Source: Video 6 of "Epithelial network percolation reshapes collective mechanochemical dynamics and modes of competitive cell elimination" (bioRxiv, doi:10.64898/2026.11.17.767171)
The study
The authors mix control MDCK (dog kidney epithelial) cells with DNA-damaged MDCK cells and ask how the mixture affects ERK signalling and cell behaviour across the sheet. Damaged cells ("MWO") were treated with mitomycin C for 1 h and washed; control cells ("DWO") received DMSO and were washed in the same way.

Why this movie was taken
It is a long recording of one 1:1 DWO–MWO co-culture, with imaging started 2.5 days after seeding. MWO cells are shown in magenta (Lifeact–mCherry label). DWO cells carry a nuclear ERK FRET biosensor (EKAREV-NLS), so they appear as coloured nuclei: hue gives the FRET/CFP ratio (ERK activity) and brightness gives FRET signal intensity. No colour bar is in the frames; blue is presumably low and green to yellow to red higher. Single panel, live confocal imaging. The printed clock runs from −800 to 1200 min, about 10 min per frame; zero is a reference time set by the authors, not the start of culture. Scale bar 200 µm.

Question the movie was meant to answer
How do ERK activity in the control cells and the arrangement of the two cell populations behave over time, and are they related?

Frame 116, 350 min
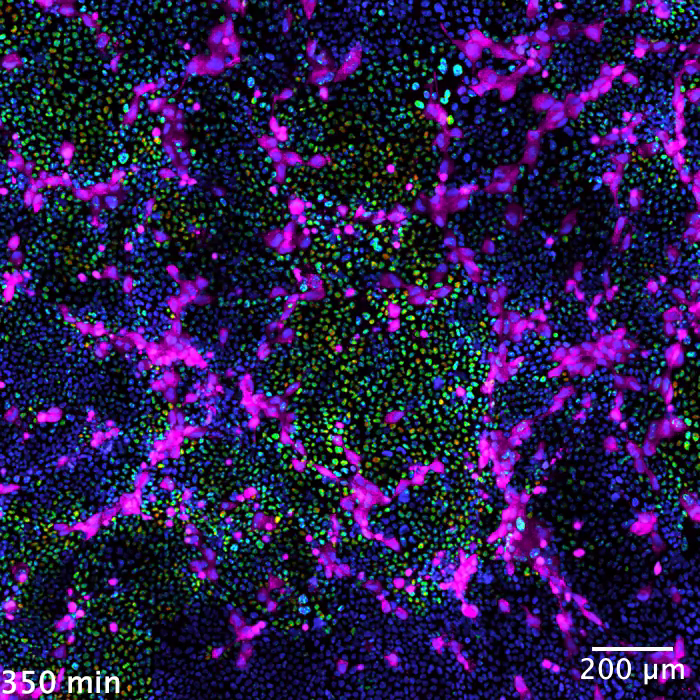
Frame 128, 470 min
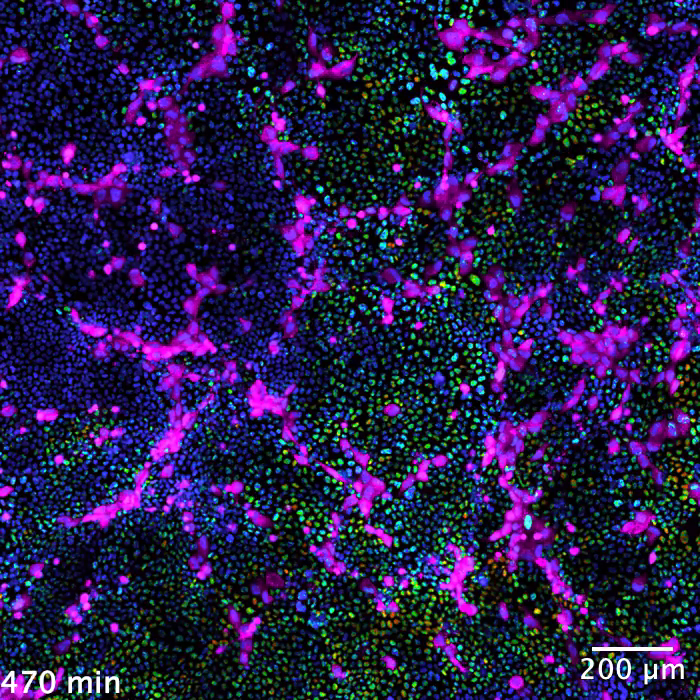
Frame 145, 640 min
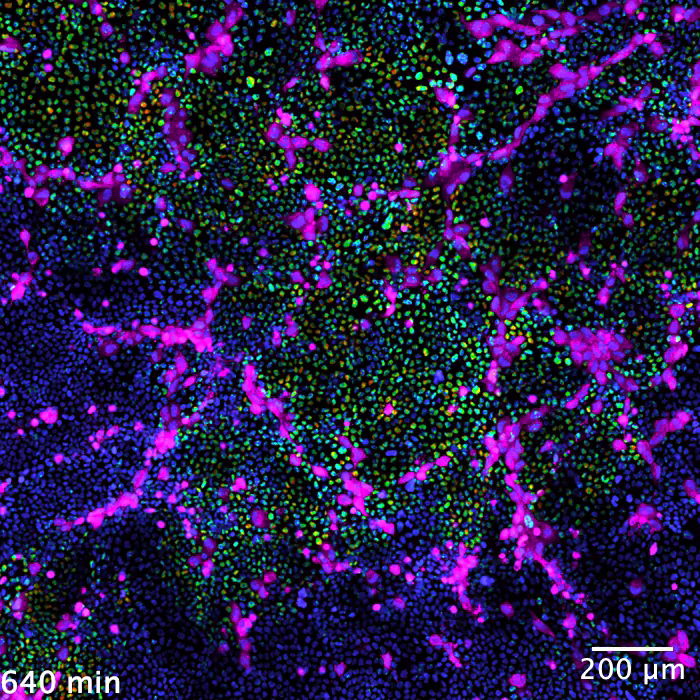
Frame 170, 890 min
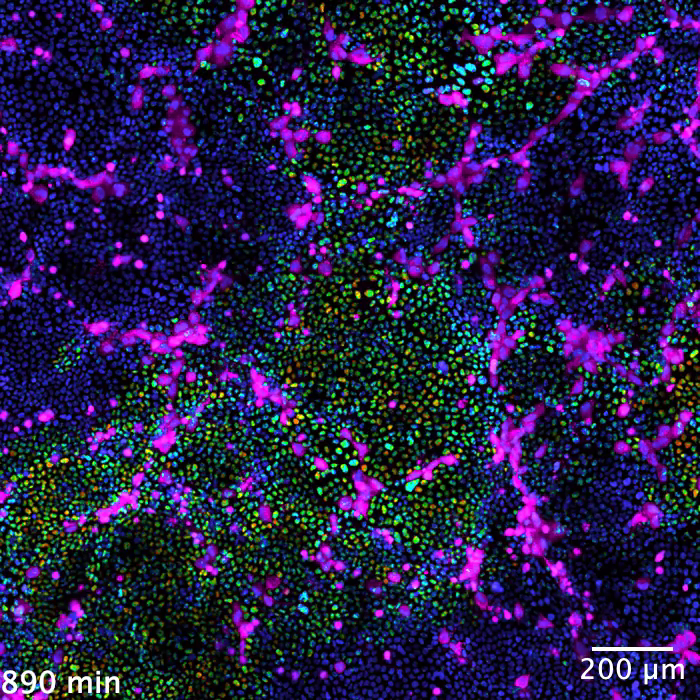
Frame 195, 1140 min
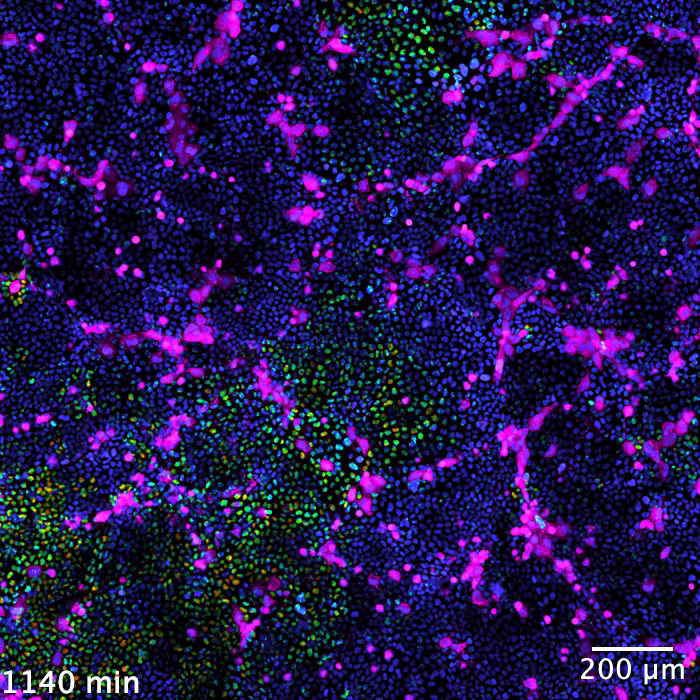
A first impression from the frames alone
ERK activity appears to rotate repeatedly about a point near an MWO junction. Seen: left, upper-left, upper-centre, central and lower tissue fire in the same clockwise order over many cycles. The centre of rotation sits near the MWO junction and shifts to just above it late on. Known: excitable media can form rotors that anchor on poorly excitable obstacles. Inference: a damaged-cell junction may pin an ERK rotor in an epithelium without any wound edge. A fixed phase gradient among oscillating cells could give the same order.

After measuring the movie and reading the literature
ERK activity circles a wandering centre
In one recorded field, ERK activity in the control cells rotates clockwise about a wandering centre for about seven cycles; this centre keeps to tissue fairly rich in damaged cells but is not fixed to the junction, and a second, opposite centre shows no such preference.

Three tests that the causal claim needs could not be run: ablation of the junction, a damaged-cell-free field of equal size and length, and further 1:1 fields. What follows concerns one field with two rotation centres.

Once control cells regain a connected network, their ERK activity pulses about every 110 min. The first reader saw clockwise firing around a point near an MWO junction. That is confirmed. Without temporal filtering, the clockwise mode is the largest of the three modes compared (clockwise, in phase, counter-clockwise) in 7 of 7 one-period windows from frame 113, and in 0 of 7 for a right-hand control ring. A fixed loop of about 320 µm radius carries a full turn of phase in 78 of 78 frames from 123 to 200. Frames 107-122 are intermittent, so the start is later than first stated. A second centre, turning the other way, appears at the lower right at about frame 156 and dominates its ring in the last 3 of 3 windows. Synthetic rotors sampled through the real mask were recovered to within 15 µm. Long life alone proves little, as phase-randomised surrogates show.

The idea that a junction pins the rotor is not supported. The left centre lies within 64 µm of the junction in 0 of 76 frames, within 100 µm in 7, and roams over about 400 µm. A looser link to damaged cells remains open. Over its whole path the left centre is nearer large MWO clusters than 97% of displaced copies of that path, mostly because of frames 123-152, and the mask does not create this. Against it, this is one path and several related comparisons, the closeness weakens after frame 153 (11th percentile), and the partner shows none (75th). I therefore withdraw my earlier view that independence from MWO tissue was close to established.

Phase speed rises outward from about 5 to 15 µm/min. I infer a phase wave in a coupled, self-oscillating sheet, perhaps a defect left where separately starting domains merged. Fixed offsets among uncoupled oscillators are disfavoured by the moving centre but not excluded.

The paper describes oscillatory waves but no rotation in its text or in Figures 1-4, 6, S3 and S4. The nearest paper opened is a vertex model that yields spiral pairs from designed starts (PMC12395394). What is left as new is one spontaneous experimental case, within open-access searches. Phase maps of large, long solo sheets and more 1:1 fields would decide whether damaged cells matter.

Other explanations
1) Rotor pinned at the junction itself: about 5%. Against: 0 of 76 frames within 64 µm; 7 of 76 within 100 µm; drift of hundreds of µm. For: the core stays in the same quarter of the field, and the loop of 320 µm radius around the junction encloses it in 90% of frames.

2) MWO-rich tissue seeds or loosely steers the left rotor: about 30%, overlapping the best explanation. For: 3rd-percentile closeness over f123-198, strongest early (12 vs 30 µm to any MWO in f123-152); not a masking bias; a break in firing order near the lower-left MWO arm before f150. Against: one path, about a dozen related comparisons without correction; only 25th/11th percentile after f153; the partner shows none (75th percentile for large clusters). Count: 1 of 2 centres.

3) Fixed phase offsets among uncoupled oscillators: about 12%. Against: the core travels and a second centre arises, so the offsets change. Not excluded, since coupling was not perturbed.

4) Processing artefact: under 3%. Against: visible in raw frames, present without temporal filtering, absent in the control ring, robust to 9 settings, synthetic rotors recovered.

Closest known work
Nearest, opened: PMC12395394, a vertex model with stretch-triggered contractility inspired by ERK; gives pairs of self-sustained spirals from designed starts and suggests FRET imaging as a test. Same: spiral pair in a confluent sheet. Differs: theory, excitable units, designed start. Left as new: one experimental field with a spontaneous ERK rotation and a later opposite partner.

PMC13738475, opened (only abstract-length text available): oscillating forces and calcium waves in spheroids; the text returned mentions no rotation.

Abstracts only: PMC7935486 (helical ERK waves in the cochlear duct), PMC9499537 and PMC11308913 (ERK waves from dying cells), PMC7892579 and PMC8548211 (travelling ERK waves in migrating sheets), PMC5434080 (spirals pinned to heterogeneities in cardiac models).

No experimental ERK spiral in a flat epithelium was found in 10 searches of open-access PMC; closed papers were not covered.

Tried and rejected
Singularity lifetime as proof: rejected by surrogates.
Pinning at the junction: rejected by distances and nested loops.
My earlier statement that the core is close to independent of MWO tissue: withdrawn, because it rested on f153-198 only; the whole path gives the 3rd percentile.
Masking bias as the cause of that closeness: tested with synthetic rotors, not found.
Detuned regions from period maps: too few cycles to decide.
Videos 1 and 4 as controls: too small and weak.

